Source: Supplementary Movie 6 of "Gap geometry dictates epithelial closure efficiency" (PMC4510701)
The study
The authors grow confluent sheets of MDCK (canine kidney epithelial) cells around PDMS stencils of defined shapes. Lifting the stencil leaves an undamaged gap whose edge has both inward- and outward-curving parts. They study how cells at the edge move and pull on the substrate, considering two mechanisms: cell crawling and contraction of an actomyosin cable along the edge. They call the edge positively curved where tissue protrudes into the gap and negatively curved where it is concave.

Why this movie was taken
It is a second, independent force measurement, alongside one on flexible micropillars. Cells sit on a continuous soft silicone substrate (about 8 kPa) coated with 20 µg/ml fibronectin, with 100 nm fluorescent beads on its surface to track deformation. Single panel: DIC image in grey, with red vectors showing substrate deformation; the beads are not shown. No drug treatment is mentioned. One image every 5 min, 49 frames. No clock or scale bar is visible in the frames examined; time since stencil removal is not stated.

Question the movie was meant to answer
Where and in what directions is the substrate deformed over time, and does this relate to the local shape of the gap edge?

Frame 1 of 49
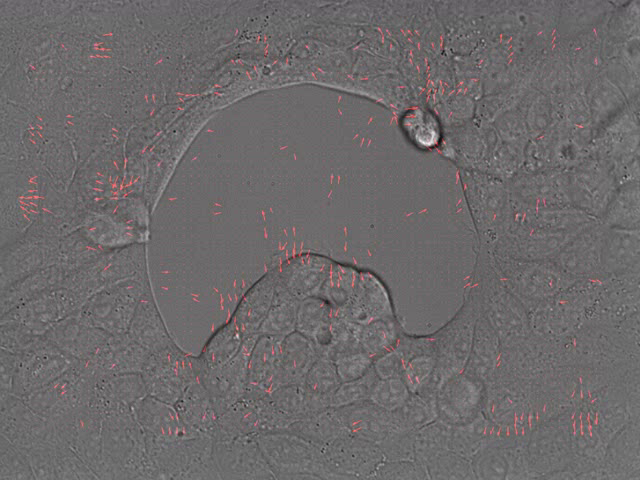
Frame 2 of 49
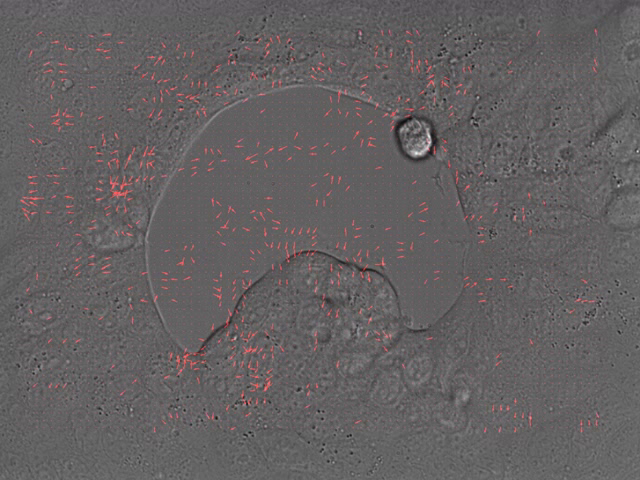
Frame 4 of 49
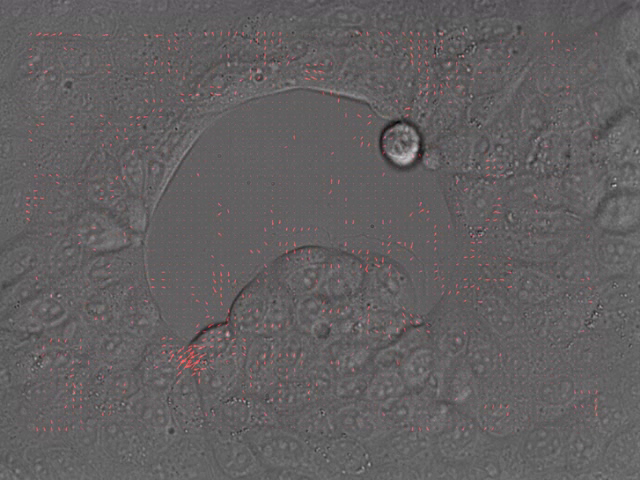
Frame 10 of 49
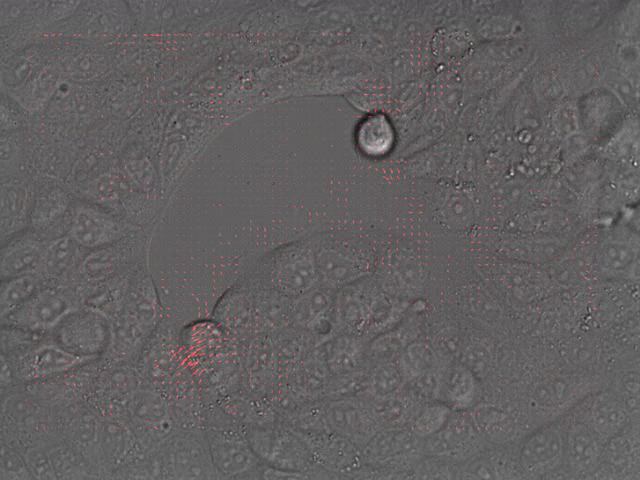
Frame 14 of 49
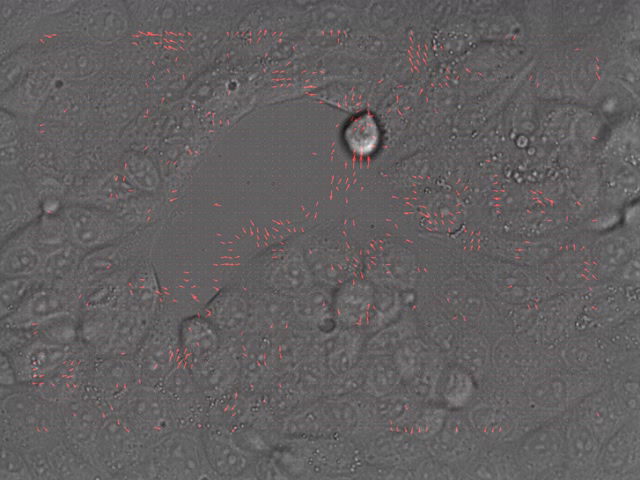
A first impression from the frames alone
Deformation pattern in the bare gap is fixed in place and fades gradually, so it is neither random noise nor simply local traction. Frames: small vector groups in the middle of the gap and the row ahead of the crest recur at nearly the same substrate positions in frames 2-7, mainly shrinking, and the row stays recognisable to about 9-10 while the lamellipodium spreads. Random tracking noise would not repeat like this, and crawling traction should travel with the front. Inference: the pattern may be a residual imprint relaxing in the silicone after stencil removal, a long-range elastic field from the whole rim, or a reference-image, focus or vector-scaling effect. This bears on the main question, because the early inward-pointing vectors at the crest, the best evidence for crawling, sit in the same fading pattern.

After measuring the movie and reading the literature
Faint arrows in empty gap follow microscope focus
In this one movie, the small repeating arrows drawn on the empty surface inside the gap are probably tracking errors that come and go with image focus, whereas the arrows at the tip of the bulging tissue point inward together and shift forward with the cells.

The finding asks whether arrows on bare substrate undermine the evidence that cells at the convex crest crawl. Two limits come first: the raw beads are not in the movie, so the cause cannot be tested directly, and everything below is one gap in one movie.

Arrows in the open gap do recur in place. In an always-bare area, correlation beat every shifted control in 9 of 9 consecutive frame pairs, and directions repeat. The fade, however, is not gradual: 119, 90, 13, 53, 28, 14, 4, 14, 6 in frames 2-10, and distant tissue rises and falls with it (rho 0.89). An imprint confined to the stencil footprint should not do that.

Focus changes in step. Frames 2, 3 and 5 look out of plane, and 4 and 6-9 sharp; all 3 out-of-focus frames carry more bare-gap signal than all 6 others. That grouping was not blind. Tissue contrast agrees (rho -0.87, n=9; detrended r -0.74), but contrast outside the grid does not survive detrending. Neighbouring mid-gap arrows are weakly ordered (axial 0.18, against 0.78 at the crest), yet above chance (p=0.012), and they are no more isolated than arrows in tissue. I infer, at about 70%, a tracking error repeated because each frame is compared with one rest image. A sister paper with the same silicone used such an image; the source passages I read do not state theirs. Uneven error from defocus and bead clumps is already known.

The crest differs. Its vectors point into the tissue in 89 of 94 node-frames, against 52 of 118 mid-gap. The row at y about 227 is static, as the reader said, but from about frame 4 a faint lamellipodium lies at or near it (by eye). Crest signal advances at every step across the six focused frames, y 245 to 229, as the body edge advances, and still advances overall after static subtraction, with a reversal at frame 4. Against this, one distant strip also drifts, the other way, and crest amplitude shares the frame-wide dips. So real inward pull at the crest is likely (about 70%), not proven.

The paper does not report this background in what I read: Fig. 3 plots pillar data, the pillar movie leaves the gap blank, and no supplementary figure legend covers this experiment. Vector scaling could not be excluded as a contributor. The modest lesson is not to read magnitudes from the early frames, while the crest's direction of pull largely survives.

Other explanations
Stencil imprint relaxing in silicone (about 7%): predicts smooth decay limited to the stencil footprint. Against: drop at frame 4, recovery at 5, and a shared fade in distant tissue. For: bare signal falls further, to 0.11 of frame 2 by frame 9 against 0.31-0.32 elsewhere. || Long-range elastic field from the rim (about 7% for mid-gap; may contribute near the crest): predicts smooth vectors; mid-gap order is weak but not zero (axial 0.18, p=0.012). || Vector autoscaling as main cause (about 10%): for: hotspot maxima stay similar while the rest fades. Against: far vs hotspot rho -0.36, p=0.31, and bare signal jumps 13 to 53 from frame 4 to 5 while the hotspot mean hardly changes, 372 to 399. Scale not established. || Loosely bound surface beads dislodged before the rest image (about 6%): would give fixed disordered spots, not a focus-linked fade. || For the crest only: real inward traction (about 70%) over a static background. For: 89 of 94 inward, and advance in focused frames. Against: its amplitude also falls from frame 3 to 4 (233 to 99) and at 8 (51), so it too shares the frame-wide changes, and a distant strip also drifts.

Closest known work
Nearest: PMC12251289 (passages opened): bead clumps, empty areas and out-of-focus regions give spatially uneven PIV displacement error in traction microscopy. Same kind of artefact, quantified there from bead images; what is left here is only that one published gap movie appears to show it. PMC4309897 (passages opened): same 1:1 soft silicone and 100 nm beads, stress-free image after lysis; non-adhesive gaps; no bare-gap background in the passages read. PMC3178539 (passages opened): silicone gels for traction microscopy; nothing found there on slow relaxation. PMC13335583 (abstract in search only): viscoelastic substrates can mislead elastic analysis, relevant to the imprint rival. PMC5325618 (opened, no matching passage). PMC4510701 is the source.

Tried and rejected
Automatic texture segmentation of the gap failed because grid dots break it up, so regions are hand polygons. Arrow sign from ray casting is ambiguous where long collinear arrows chain (frame 1 far: signed 0.01, axial 0.84), so axial measures were used for order. Longest-arrow test of autoscaling was inconclusive. Isolation of bright nodes did not separate mid-gap from tissue. Static subtraction with distant control strips: right strip no trend (rho -0.07), left strip a trend the other way (rho 0.90). First pillar tracking failed on a library argument, redone in a check. DIC registration shifts were about 0.6 px or less per frame and three dark specks look stationary by eye. Four further movies were not opened: by their legends none shows substrate vectors.

